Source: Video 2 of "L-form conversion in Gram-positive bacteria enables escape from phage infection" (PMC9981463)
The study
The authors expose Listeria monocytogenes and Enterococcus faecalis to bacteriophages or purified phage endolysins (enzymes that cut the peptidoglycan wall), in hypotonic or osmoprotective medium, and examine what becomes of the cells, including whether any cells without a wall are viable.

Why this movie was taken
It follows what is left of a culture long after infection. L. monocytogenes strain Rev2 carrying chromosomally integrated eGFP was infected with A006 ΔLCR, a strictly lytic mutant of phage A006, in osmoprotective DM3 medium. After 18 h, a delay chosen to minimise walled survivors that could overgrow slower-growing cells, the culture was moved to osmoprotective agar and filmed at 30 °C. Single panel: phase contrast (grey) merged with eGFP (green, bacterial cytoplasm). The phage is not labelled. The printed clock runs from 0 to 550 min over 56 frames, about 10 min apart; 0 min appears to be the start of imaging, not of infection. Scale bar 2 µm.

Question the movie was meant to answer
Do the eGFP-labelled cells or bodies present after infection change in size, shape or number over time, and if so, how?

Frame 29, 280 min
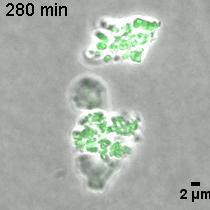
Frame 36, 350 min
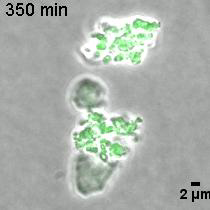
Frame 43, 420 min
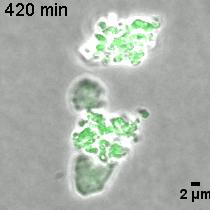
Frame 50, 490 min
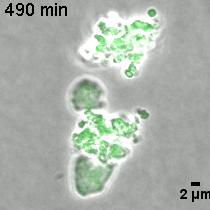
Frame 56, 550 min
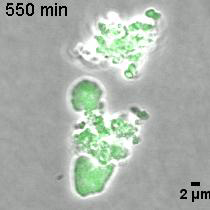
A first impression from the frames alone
The compartments fill with eGFP only after their outlines have stopped growing. In the frames, both compartments reach near-final outlines by about 280-320 min while still dim, then become evenly eGFP-bright by 550 min. Growth in projected size and accumulation of cytoplasmic reporter are therefore separated by hours. A wall-less cell that simply grows should keep concentration roughly constant. Inference: the compartments may first be made as dilute, membrane-rich bodies and later restart protein synthesis. One speculative route is that they leaked cytoplasm through a lysis lesion or burst, resealed, and then recovered. Late eGFP maturation, thickening in z, or inflow through unseen tubes would look similar. If synthesis is the cause, bodies that look like eGFP-poor debris at 18 h would include dormant but living cells, and endpoint eGFP scoring would undercount survivors.

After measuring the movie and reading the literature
Late eGFP brightening tracks a focus shift
Two large wall-less bodies really do turn bright green hours after their outlines stop growing, but in the last two hours two unlabelled specks in the same field change focus, one sharpening and one fading, so the steep part of the brightening probably reflects a moving focal plane and cannot be read as dormant cells restarting.

Listeria cells that lose their wall can live on as L-forms, swelling and dividing irregularly. Here two large, faint bodies grow beside green clumps. The first reader saw them brighten after their outlines stopped growing and suggested that nearly empty bodies had restarted protein synthesis.

What could not be tested comes first: the movie has no z-stack, no separate eGFP channel and no drug or bleaching control, and the paper does not say whether it was confocal. Any cause is inferred.

The observation holds in 2 of 2 bodies. The lower body's edges are fixed from about 320 min, yet its green rises from 10.7 to 62.5 by 550 min; the upper rises from 15.8 to 60.8. Half of the final signal arrives in the last hour.

The interpretation is not supported, because focus changes in that same period. Two unlabelled specks lie outside the cells. One, beside the lower body, shrinks from a smudge to a small dark spot: tracked contrast goes from about 19 to 39 and half-contrast area from 20 to 8 pixels, while integrated contrast stays about the same. A nearby spot without a speck does not change. The other, on the right, fades from 15 to 8. One plane comes into focus as another leaves it. Both bodies' edges sharpen, and 2 of 2 clumps lose a quarter to a third of their green, including the clump that touches neither body. A section moving towards the bodies explains this, if imaging was optically sectioned; the microscope is a Leica TCS SPE, and Video 4a shows scan shear.

Several measurements go against making this the whole story. The lower body's green more than doubled between 320 and 430 min with the first speck almost unchanged. Clumps began to dim near 400 min, before that speck sharpened; their frame-to-frame changes do not follow it, and they hardly blurred. A simple exponential also fits the bodies (r2 0.94-0.95). Bleaching may dim clumps; thickening or continuing synthesis may brighten bodies. An earlier claim of matching focus change in frames 1-17 was a window error and is withdrawn.

Dormancy is contradicted separately: both bodies enlarged while dim. No burst and reseal is seen.

Supplementary Fig. 1 prints the dim and bright states without comment. The nearest known result, GFP appearing within minutes in released Listeria L-form vesicles (PMC3368840), is a different event. One movie with two bodies cannot support the claim that eGFP scoring undercounts survivors.

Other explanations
Renewed or continuing eGFP synthesis: 0.17 as main cause. For: slow rise before the focus change; good exponential fit. Against: the steep part coincides with the focus change in 2 of 2 specks. Restart from dormancy in particular is contradicted: both bodies enlarged while dim.
Thickening in z after lateral growth stops: 0.13. For: lower-body edge sharpens 12.5 to 22 in frames 32-40 while speck 1 is flat. Against: cannot change two separate specks. No z data.
Transfer from the clump through tubes (known in Listeria L-forms, PMC5123018): 0.05. For: the adjoining clump dims. Against: the detached upper clump dims at least as much. Conservation could not be tested because clump pixels clip.
eGFP maturation or oxygen/medium change: 0.03. Bodies and clumps move in opposite directions.
Display scaling or illumination: 0.02. Background constant, opposite signs. Bleaching may explain part of the clump dimming but not the body brightening.
Leak, reseal, recover: no burst or loss seen in 56 frames; untested otherwise.

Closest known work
Nearest: PMC3368840 (opened). Same: dim wall-less Listeria vesicles that later become GFP-positive, read as maturation or activation. Differs: internal daughter vesicles released or exposed to nisin, about 1 min, independent dyes for activity, no phage. PMC5123018 (opened): GFP cytoplasm moves between Listeria L-forms through tubes, shown by bleaching, on a Leica TCS SPE confocal; no hours-late filling. PMC10813599 (opened): expression varies among L-form cells, and fluorescence per OD rises after exponential phase; populations. PMC7264237 (abstract only): enlarged protoplasts form vacuoles. Left as new: nothing secure; at most the modest slow rise in 2 bodies before the focus change.

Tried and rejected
Fixed-window speck measure: wrong in frames 1-17 because the speck drifts by about 10 px; its early correlation is withdrawn and the test was redone with tracking. Protruding cells as extra focus tests: 'right' and 'bot' regions missed the cells. Background grain: insensitive to focus. Clump sharpness: no clear blur, counts against. Row-shear statistic for scanning: did not flag even Video 4a, where shear is visible, so useless as a negative. A check stopped with an error before its dot table and picture; the second speck was measured in a check. Repeated frames: none.

